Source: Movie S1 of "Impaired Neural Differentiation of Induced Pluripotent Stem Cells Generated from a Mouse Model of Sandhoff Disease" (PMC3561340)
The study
The authors make iPSCs from Hexb-/- mice, which lack β-hexosaminidase activity and model the glycolipid storage disorder Sandhoff disease, and compare them with wild-type mouse iPSCs in tests of pluripotency and differentiation.

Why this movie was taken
It belongs to the tests of spontaneous differentiation, including differentiation towards heart muscle cells. This is the wild-type control (the paper's wild-type line is iPS-MEF-Ng-20D-17); a companion movie shows the Hexb-/- iPSCs. iPSCs were aggregated into embryoid bodies in suspension for 7 days, then plated on gelatin-coated dishes in differentiation medium; the text places these observations 2 to 5 days after attachment. Single panel, apparently transmitted light, with no fluorescent marker described; the meaning of the orange tint is not stated. The paper does not identify individual structures in this view. Frame interval, playback speed and scale are not given; no clock or scale bar is printed.

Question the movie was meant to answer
Does any part of the differentiating culture move or change shape during filming, and if so where and with what timing?

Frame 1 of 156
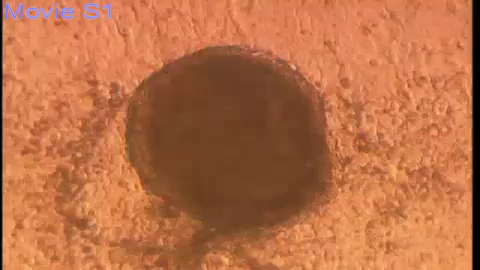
The wild-type iPSCs have built an embryoid body, a compact ball of differentiating cells that has settled on gelatin and is surrounded by a carpet of cells, most of which probably migrated out of it. The ball is many cell layers thick, so it blocks the transmitted light and its interior cannot be read; only a thinner, more translucent rim lets light through along part of its edge. Around it, flatter cells cover the dish near the top, while rounded or piled-up cells crowd the flanks, and denser strands run from the ball's lower margin into the outgrowth, suggesting firm attachment.

In embryoid bodies generally, loss of pluripotency signals lets cells form derivatives of all three germ layers. Some mesoderm becomes cardiomyocytes, which fire spontaneously: each action potential admits calcium, calcium releases the block on actin-myosin sliding, and gap junctions spread the excitation so neighbours shorten together. Such a patch would tug rhythmically on passive tissue, whereas migration or spreading would be slow and one-way.

These cells retain β-hexosaminidase, so they set the baseline for the Hexb-/- line. A single frame cannot show contraction or identify heart muscle; the smooth, rounded outline is simply the reference shape, at an unknown phase of any cycle.

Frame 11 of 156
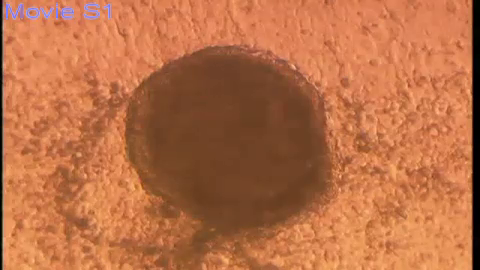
The embryoid body stays mechanically quiet over this short stretch. Its outline keeps the same width and curvature, the strands at its lower margin are neither pulled taut nor slackened, and the neighbouring outgrowth keeps its arrangement. The slight changes in texture among the cells on the left flank, and in the translucent rim beside them, appear mainly in the latest frame without a clear shared direction. They are no firmer than image-compression changes, so I would not read them as cells shortening.

This stillness does not rule out heart muscle. Cardiomyocytes relax between beats as calcium is pumped back into the sarcoplasmic reticulum and out of the cell, so a beating patch could be in such a pause. A small or deep patch might also move too little tissue to show, or there may be no contractile tissue here. With the frame interval unknown, the length of this quiet period cannot be converted into a rate.

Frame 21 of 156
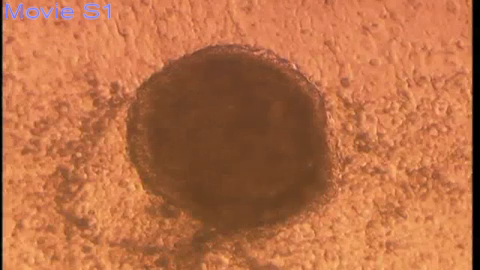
The embryoid body makes its first convincing movement, probably because contractile cells within it have begun to shorten. It held still at first; then, late in the interval, its left margin drew slightly inward, most clearly at the upper-left shoulder, while the top edge rose a little. The surrounding outgrowth kept its position, so this is motion of the ball rather than drift of the dish or camera. Because the top and right edges moved outward slightly instead of closing in, the ball seems to be tilting or being dragged as a whole, with a little local deformation on the left, rather than shrinking evenly.

An off-centre patch of cardiomyocytes could do this, tugging the cohesive, passive tissue against its attachments to the dish. The source cannot be placed: the moving rim may simply be pulled from elsewhere. One small displacement with no return yet is not a beat; a fluid nudge or slow contraction by non-cardiac cells remains possible. Recoil and repetition would favour heart muscle.

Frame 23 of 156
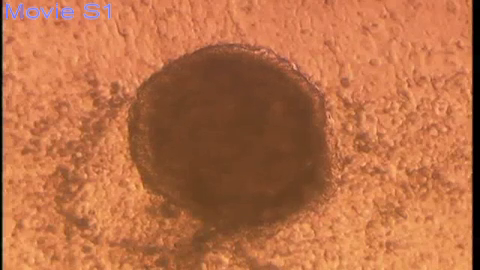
The embryoid body is still contracting strongly, and the movement spreads to parts of it that had not yet drawn in. Its left margin more than doubles its inward displacement and its upper rim nearly doubles its rise, in two steps of which the second is only somewhat smaller. The lower-right margin, which had held still, now moves inward too, while the upper-left shoulder, first to move, has stopped and starts to ease. The ball is therefore narrowing from side to side and bulging upward, and not simply being dragged along. The outgrown cells next to its left margin are pulled slightly toward it; those farther out stay put.

A brisk start that slows as stretched tissue and dish attachments resist is what a cardiomyocyte patch would give as calcium rises and myosin pulls on actin. The staggered order, upper-left first and lower-right last, could be excitation crossing coupled cells or just a local tug travelling through soft tissue. A nudge from the medium remains possible, though it would less easily move the margins inward one after another. The left margin has not recoiled, so no complete beat has been shown.

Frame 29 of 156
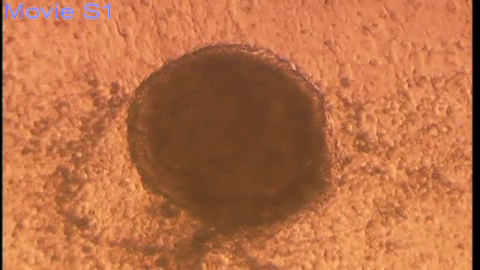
The embryoid body passes through a short peak and is then well into its recoil. Its left margin and top rim stay near full displacement for only about four frames, then give back more than a third of it by the end of the interval. The upper-left shoulder lets go earliest and is already back at its resting place, while the lower-right margin, which drew in last, is only beginning to ease. The outgrown cells beside the left margin, pulled toward the ball by about a fifth as much as the margin itself, slide back with it.

If cardiomyocytes made the pull, this would be relaxation: calcium is pumped back into the sarcoplasmic reticulum and out of the cell, myosin lets go of actin, and stretched tissue and attachments spring back. The part that moved first also returned first, as expected if cells near the upper-left shoulder contract ahead of the rest, although changing direction of a passive drag could look similar. Recoil makes a one-way slow contraction less likely. However, a ball nudged by the medium would also settle back elastically. Only repetition would separate the two.

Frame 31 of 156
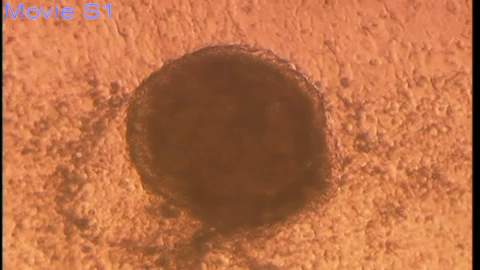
The embryoid body keeps relaxing toward its starting shape, and quickly. Its left margin and top rim each give back about half of their remaining displacement, in two similar steps. The lower-right margin, which had been drawn in late, now moves outward as well, while the upper-left shoulder is already home. The outgrown cells next to the left margin ease back with it, and those farther away stay where they were.

If cardiomyocytes are responsible, calcium is probably still being cleared and the remaining cross-bridges are letting go, while stretched cell junctions, matrix and attachments to the dish push the tissue back. The same passive elasticity would restore a ball nudged by the medium, so the recoil tells us that the tissue is springy and anchored rather than what moved it. The movement now looks largely reversible, which argues further against slow migration or spreading, but one excursion does not establish a rhythm.

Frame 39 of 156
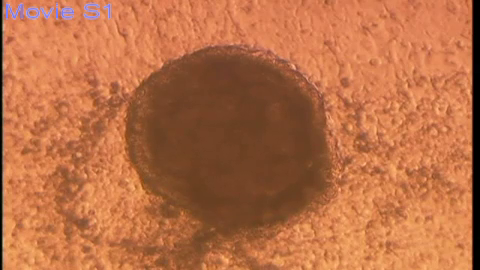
The embryoid body finishes its recoil and comes to rest. Its left margin eases outward through the last quarter of its displacement, the top rim sinks by a similar share and the lower-right margin returns outward, all mostly in the first few frames; then the outline creeps to a stop. The outgrown cells beside the ball settle back with it. Faint changes in the dark interior show no shared direction and are no larger than compression flicker, so they give no sign of a hidden patch still shortening.

A return that slows to a stop is what a springy, anchored tissue does once the load comes off: stretched junctions, matrix and attachments to the dish give back their stored tension. If cardiomyocytes made the pull, they are now probably in the relaxed phase, with cytosolic calcium low and the membrane at rest or drifting toward its next threshold. A ball nudged by the medium would also settle and stay still, so the useful test is whether the same sequence now recurs. None has begun yet.

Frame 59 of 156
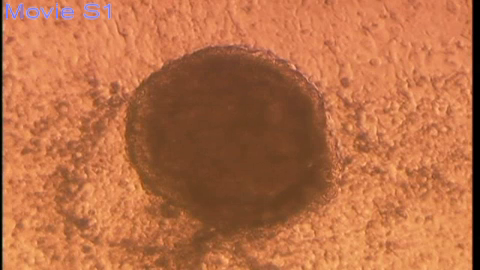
The embryoid body stays at rest throughout this interval. Its left margin, upper-left shoulder and top edge hold the position they recoiled to, and the strands below it and the surrounding outgrowth do not shift. Faint mottling in the dark interior changes without a shared direction, as compression would make it, so it gives no evidence of a contracting patch inside.

This quiet spell lasts about as long as the whole earlier pull and recoil, so a second movement of that size and duration should have been seen. If cardiomyocytes made the pull, they are probably in a long pause between beats, with calcium low and pacemaker-like cells not yet at threshold; young cardiomyocytes in embryoid bodies often beat slowly or irregularly. The longer pause is also what a single nudge from the medium would leave behind, so the evidence for a rhythm is no stronger. The stable resting shape does show that the earlier movement left no obvious lasting deformation.

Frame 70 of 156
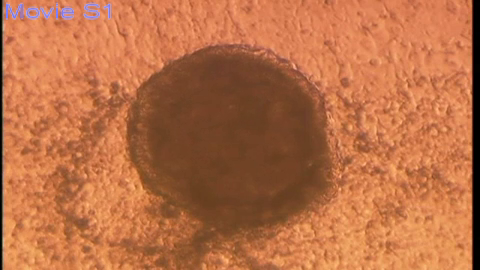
The embryoid body pulls again, in the same way as before, which makes spontaneous contraction by a cardiomyocyte patch the best explanation so far. It stays at rest for most of the interval; then, in the last two or three frames, its upper-left shoulder draws inward, followed a frame later by the left margin, while the top rim rises and the upper-right edge moves outward. The lower-right margin has not yet drawn in, and only the outgrown cells touching the left side begin to follow.

The match in place, order and abrupt onset suggests that the same cells have fired again. Probably pacemaker-like cells drifted to threshold during the long pause, and the action potential spread through gap junctions and released calcium, so coupled cells shortened together against the anchored tissue. A single nudge from the medium no longer accounts for the record, though a repeated disturbance could.

The two onsets lie 49 frames apart, but one gap cannot show regularity, and this second pull has not yet recoiled. The dense interior still hides which cells generate the force.

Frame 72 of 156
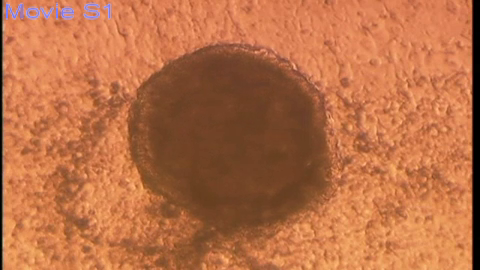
The embryoid body makes the larger half of its second pull and comes close to its peak, repeating the course of the first. Its left margin doubles its inward displacement and its top rim nearly doubles its rise, while the upper-left shoulder, which led, has stopped and begins to ease. The lower-right margin now draws inward, again about two frames behind the upper-left, and the outgrown cells beside the left margin are tugged toward the ball.

The resemblance now includes the order in which the margins move as well as the onset, which strengthens the case for cardiomyocytes: coupled cells would probably be near peak shortening, with myosin's pull increasingly balanced by stretched neighbours and attachments to the dish. Similar slowing and spread could also come from the same elastic tissue being loaded repeatedly from outside, so the time course alone does not identify the motor. The left margin has not started to recoil, and the second cycle remains incomplete.

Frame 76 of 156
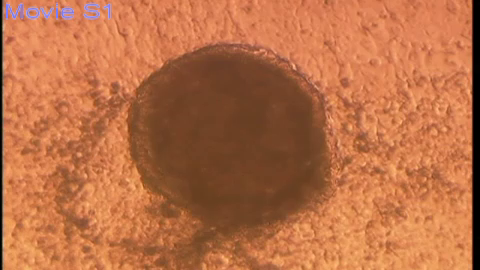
The embryoid body reaches the peak of its second pull and starts to let go, one part ahead of the others. Its left margin and top rim stay near full displacement for about four frames and slip slightly back in the latest one. The upper-left shoulder, first to draw in, has meanwhile returned almost to rest, while the lower-right margin sits at its deepest. The outgrown cells beside the left margin remain pulled toward the ball. The interior texture also changes in the latest frame, but that is compression and not shortening.

The first pull also had only a short peak and released at the upper-left first, so the second cycle is still following the same course. If cardiomyocytes are responsible, cytosolic calcium is probably starting to fall in the cells that fired first, while their later neighbours are still near peak shortening. The staggered release could instead reflect how the tissue swings on its attachments, so it does not by itself show a wave of excitation. Full recoil would complete the second cycle and strengthen the case for beating.

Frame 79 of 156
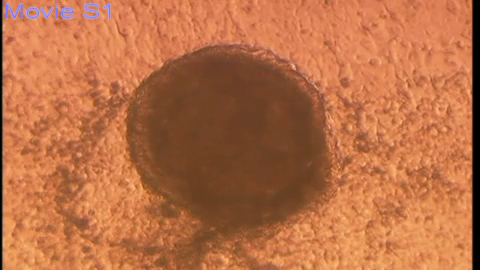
The embryoid body goes through the steepest part of its second recoil. Its left margin and top rim give back about half of their full displacement in three nearly equal steps, and the lower-right margin moves outward as well, while the upper-left shoulder is already home. The outgrown cells beside the left margin slide back too. The tissue therefore retraces its path, with the same parts returning in the same order as before.

Both times the left margin has stayed at least half drawn in for about eight frames. Cardiomyocytes would explain this well, since their action potential and calcium transient set how long each contraction lasts: calcium is probably now being pumped back into the sarcoplasmic reticulum and out of the cells, so cross-bridges detach and stretched junctions and attachments restore the shape. A repeated outside nudge would have to match the first in direction, order and duration, which makes it less likely, though not excluded. The return is still incomplete, and two cycles cannot establish a regular rhythm.

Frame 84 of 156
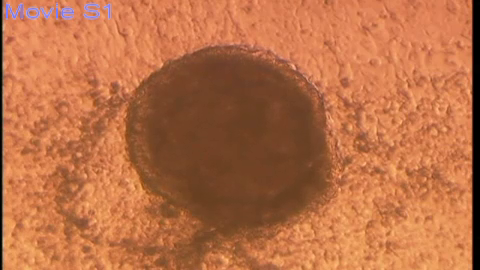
The embryoid body completes the last third of its second recoil and comes close to rest, so the movement is now a reversible cycle that has happened twice. Its left margin eases further outward, mainly in the first two or three steps, and then nearly holds. The top rim settles by a similar share and the lower-right margin returns outward, while the distant outgrowth stays put.

The slowing return repeats the first recoil and fits stored elastic tension running out. If cardiomyocytes are pulling, their cross-bridges have probably mostly detached as cytosolic calcium falls, leaving stretched junctions and dish attachments to restore the shape. Two similar sequences of pull, brief peak and recoil, separated by a longer rest, make spontaneous beating the most economical reading, although a repeated outside disturbance is not strictly excluded and no marker identifies the cells. With only one interval between onsets, regularity is untested; a third pull after a similar pause would support pacemaker-like timing.

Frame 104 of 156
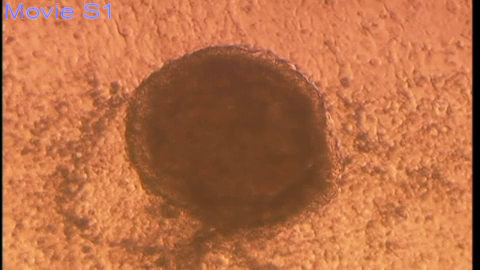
The embryoid body comes fully to rest and stays there, just as it did after its first cycle. Its left margin settles outward by at most a trace early on and then holds, while the top rim, right side and surrounding outgrowth keep their places. Mottling in the dark interior changes without moving the outline, so it gives no sign of weaker contractions between the two pulls.

If cardiomyocytes are responsible, they are probably relaxed, with cytosolic calcium low and pacemaker-like cells drifting slowly toward threshold. The absence of a third pull does not count against a rhythm: the first two began about 50 frames apart, so a regular beat would not be due until around frame 120. The return to nearly the same resting outline also shows that neither cycle left obvious lasting deformation, as expected of elastic, anchored tissue, whatever loads it.

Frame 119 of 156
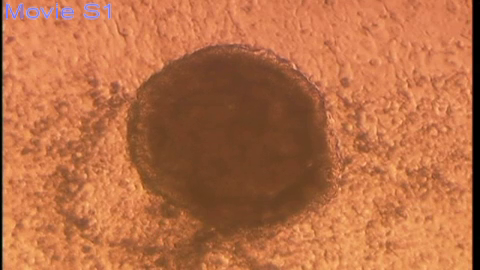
The embryoid body starts a third pull, almost exactly when a regular beat was due. It stays at rest until the last two or three frames, when its upper-left shoulder draws inward, the left margin follows a frame later, and the top rim rises as the upper-right edge moves outward. The lower-right margin has not yet drawn in, and only the outgrown cells touching the left side begin to follow.

Matched by the same phase of each pull, the three beats are 49 frames apart both times, equal to within a frame. Such timing points to an internal pacemaker: probably spontaneously active cardiomyocytes that drift back to threshold after each rest and, through gap junctions, trigger the same coupled patch. The repeated order suggests that the same tissue is recruited each time. Periodic outside disturbance is now a strained explanation, though no marker confirms heart muscle and two intervals are a small sample. The actual beat rate remains unknown without a time scale, and this pull has yet to peak or recoil.

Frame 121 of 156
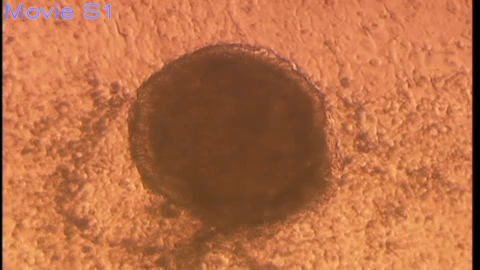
The embryoid body carries its third pull close to its peak, following the course of the first two. Its left margin doubles its inward displacement in two steps, the second smaller, and its top rim nearly doubles its rise. The upper-left shoulder has already turned back, and the lower-right margin now draws inward. The outgrown cells beside the left margin are tugged toward the ball, while more distant cells stay still. The same parts of the tissue are again being deformed in the same order.

Each pull has now risen to near its peak within about four frames. If cardiomyocytes are responsible, a similar set of coupled cells is probably being recruited on each beat, with calcium-driven cross-bridges nearing a balance against stretched neighbours and dish attachments. The repeatable slowing also reflects the tissue's elasticity, so it adds less to the case for heart muscle than the regular onsets do. If this cycle matches the others, the left margin should stay near its peak for only about four frames and be roughly half released by frame 127.

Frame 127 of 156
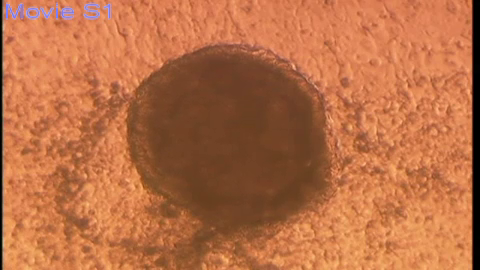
The embryoid body passes the short peak of its third pull and is about half released by the end, as the first two cycles predicted. Its left margin stays near full displacement for about four frames, then gives back close to half. The top rim sinks by a similar share, the upper-left shoulder is already back at rest, and the lower-right margin, which reached its deepest point last, has begun to ease. The outgrown cells beside the left margin return with it.

All three times the left margin has stayed at least half drawn in for about eight frames, so the length of the contraction repeats as well as the onset. In cardiomyocytes, the action potential and calcium transient set that length. Calcium is probably now falling as it is pumped back into the sarcoplasmic reticulum and out of the cells, letting cross-bridges detach and stretched tissue spring back. An outside disturbance would have to reproduce the interval, the duration and the order, which is unlikely. The recoil is incomplete, and the force-generating cells remain hidden.

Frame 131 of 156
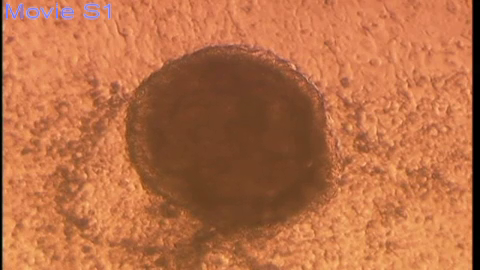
The embryoid body completes most of its third recoil and approaches its resting shape. Its left margin moves outward mainly in the first two or three frames and then slows. The top rim settles by a similar share and the lower-right margin returns outward, while the upper-left shoulder is already at rest and the distant outgrowth stays put.

As in the earlier cycles, the return tapers off and is more gradual than the abrupt pull. Cardiomyocytes generally show this asymmetry: calcium release is quick, whereas pumping it away and detaching cross-bridges takes longer. Here, the drag of passive, viscoelastic tissue probably also slows the return, so the shape of the recoil is weaker evidence for heart muscle than the regular onsets.

Three sequences of pull, brief peak and recoil make spontaneous beating by a hidden cardiomyocyte patch the strongest reading. At the same spacing, the next pull would begin at about frame 167, after the movie ends, so continued rest is now expected.

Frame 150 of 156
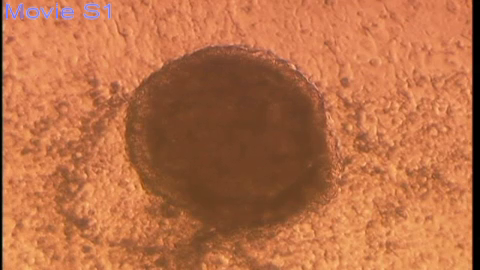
The embryoid body returns to rest and stays there, as it did after the first two cycles. Its left margin, top rim and lower-right margin settle by at most a trace and then hold with the surrounding outgrowth; the interior mottling shifts without moving the outline, so it shows no weaker or extra beat.

This rest was expected, since the next pull would begin at about frame 167, and so it agrees with the rhythm without testing it further. If cardiomyocytes are responsible, they are probably relaxed, with cytosolic calcium low while pacemaker-like cells drift back toward threshold. The tissue spends far longer at rest than pulled in, so firing probably depends on a slow pacemaker rather than on how quickly the muscle can relax.

For the wild-type baseline, the movie supports regular, reversible deformation of the ball, largest at its left margin and top, with a narrow band of outgrowth tugged along. The beat rate and the identity of the contractile cells remain unresolved.

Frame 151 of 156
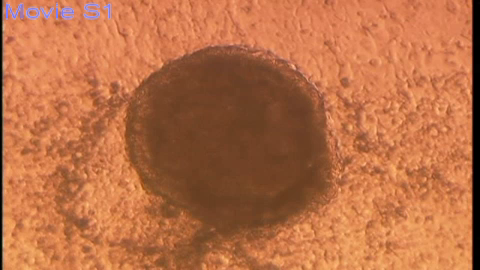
The embryoid body remains at rest across this single frame step. Its left margin, upper-left shoulder, top rim and right side all keep their places, and the surrounding outgrowth does not move. The dark interior only changes in blocky texture, which is compression re-drawing dense tissue, so it gives no evidence of a hidden patch starting to shorten.

This continued quiet is what the rhythm of about 50 frames predicts at this point, roughly 32 frames after the third onset. If cardiomyocytes drive the pulls, they are probably still relaxed, with cytosolic calcium low and pacemaker-like cells below threshold. One more resting frame adds little: it shows no early or extra beat, but neither tests the next predicted onset nor identifies the cells that generate the force.

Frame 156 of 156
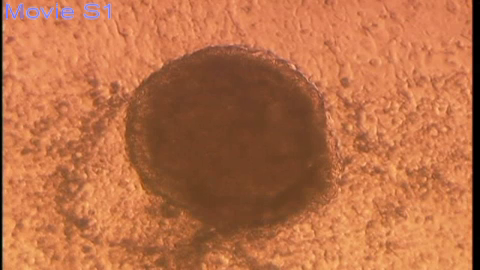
The embryoid body ends the movie at rest. Its margins, the strands beneath it and the surrounding outgrowth keep their positions through the last frame, and the dark interior changes only in blocky compression texture. If cardiomyocytes drive the pulls, they are probably still relaxed, with cytosolic calcium low and pacemaker-like cells below threshold. The movie stops about 37 frames after the third onset, too early to test a fourth pull.

Over the whole record, this wild-type culture shows three reversible pulls 49 frames apart. In each, the upper-left shoulder draws in first, the left margin and rising top rim move farthest, and the lower-right margin draws in last; outgrown cells close to the ball are tugged along while distant ones stay still. Spontaneous beating by coupled cardiomyocytes inside the ball explains this best. The force-generating cells remain unseen, no marker confirms heart muscle, and without a time scale the beat rate is unknown. The timing and extent of these pulls are what the Hexb-/- culture can be compared with, provided both movies' frame rates are known.

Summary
Wild-type iPSCs have formed a thick embryoid body, anchored to the dish and surrounded by outgrown cells. Probably, a hidden patch of cardiomyocytes drives it: a pacemaker-like cell fires, excitation spreads through gap junctions, calcium lets myosin pull on actin, and the coupled cells deform passive tissue. As calcium is cleared, stretched junctions and attachments restore the shape.

The body rested at first, then pulled near frame 20: its upper-left shoulder drew inward first, its left margin followed as the top rim rose, and its lower-right margin drew in about two frames after the shoulder. The peak lasted only about four frames; the shoulder released first, the left margin was half released by about frame 29, and the body was close to rest by frame 39. The same sequence began again near frames 69 and 118. Each pull was abrupt and each return more gradual. After the third recoil the body rested through frame 156, close to its starting outline. Outgrown cells beside the ball were tugged slightly toward it in each pull; distant ones stayed still. No marker identifies the motor cells, and real times are unknown.

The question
Yes: the embryoid body moves and changes shape, and it drags a narrow band of outgrowth. At the peak the ball narrows from side to side by between 1 and 2% of its width, and its top rises by about 1%. The largest movements are at the left margin and top rim; the lower-right margin also closes in, less and later, while the upper-right edge bulges outward. Matched by phase, the pulls are 49 frames apart both times, and each keeps the left margin at least half drawn in for about eight frames, roughly a sixth of the cycle. Frames 73 and 122 show the pulled state; frames 59 and 156 show rest. The movie answers where and in what sequence clearly. Its timing is regular over two intervals, but without a time scale there is no beat rate.

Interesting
Long rests between short pulls. The body is displaced for only a minority of each cycle, which could mean a slow pacemaker, or faster firing that only sometimes reaches the patch. In the companion Hexb-/- movie, larger contractions that move the outgrowth itself recur about every 16 frames, but the two movies' frame rates are not given, so this is not a rate difference. Confidence in the pattern is high, in the cause low. Calcium imaging at a known frame rate would separate firing from conduction. An HCN blocker alone may say little: in mouse stem-cell-derived cardiomyocytes ivabradine slowed beating modestly, and ryanodine, which blocks calcium release from the sarcoplasmic reticulum, also slowed it (PMC6042741), so both should be tried.

A staggered, lopsided deformation. In all three beats the upper-left shoulder moves and releases first and the lower-right margin moves last. This could be excitation spreading from an off-centre cardiomyocyte patch, or one local tug travelling through soft, unevenly anchored tissue. Confidence in the order is high because it repeats; in the source, low. Calcium imaging across the ball would show whether a wave exists, troponin T staining with optical sectioning would locate muscle, and cutting the lower strands would test anchoring.

How far the pull reaches. Cells just beyond the left margin move about a fifth as far as the margin, and the movement fades out over roughly a quarter of the ball's width. They start with or just after the margin and move toward it, so they are probably passive tissue being stretched, with no sign of beating of their own. Confidence in the movement is fairly high, in its passivity moderate. Traction-force microscopy and cardiac staining of the outgrowth would test this.

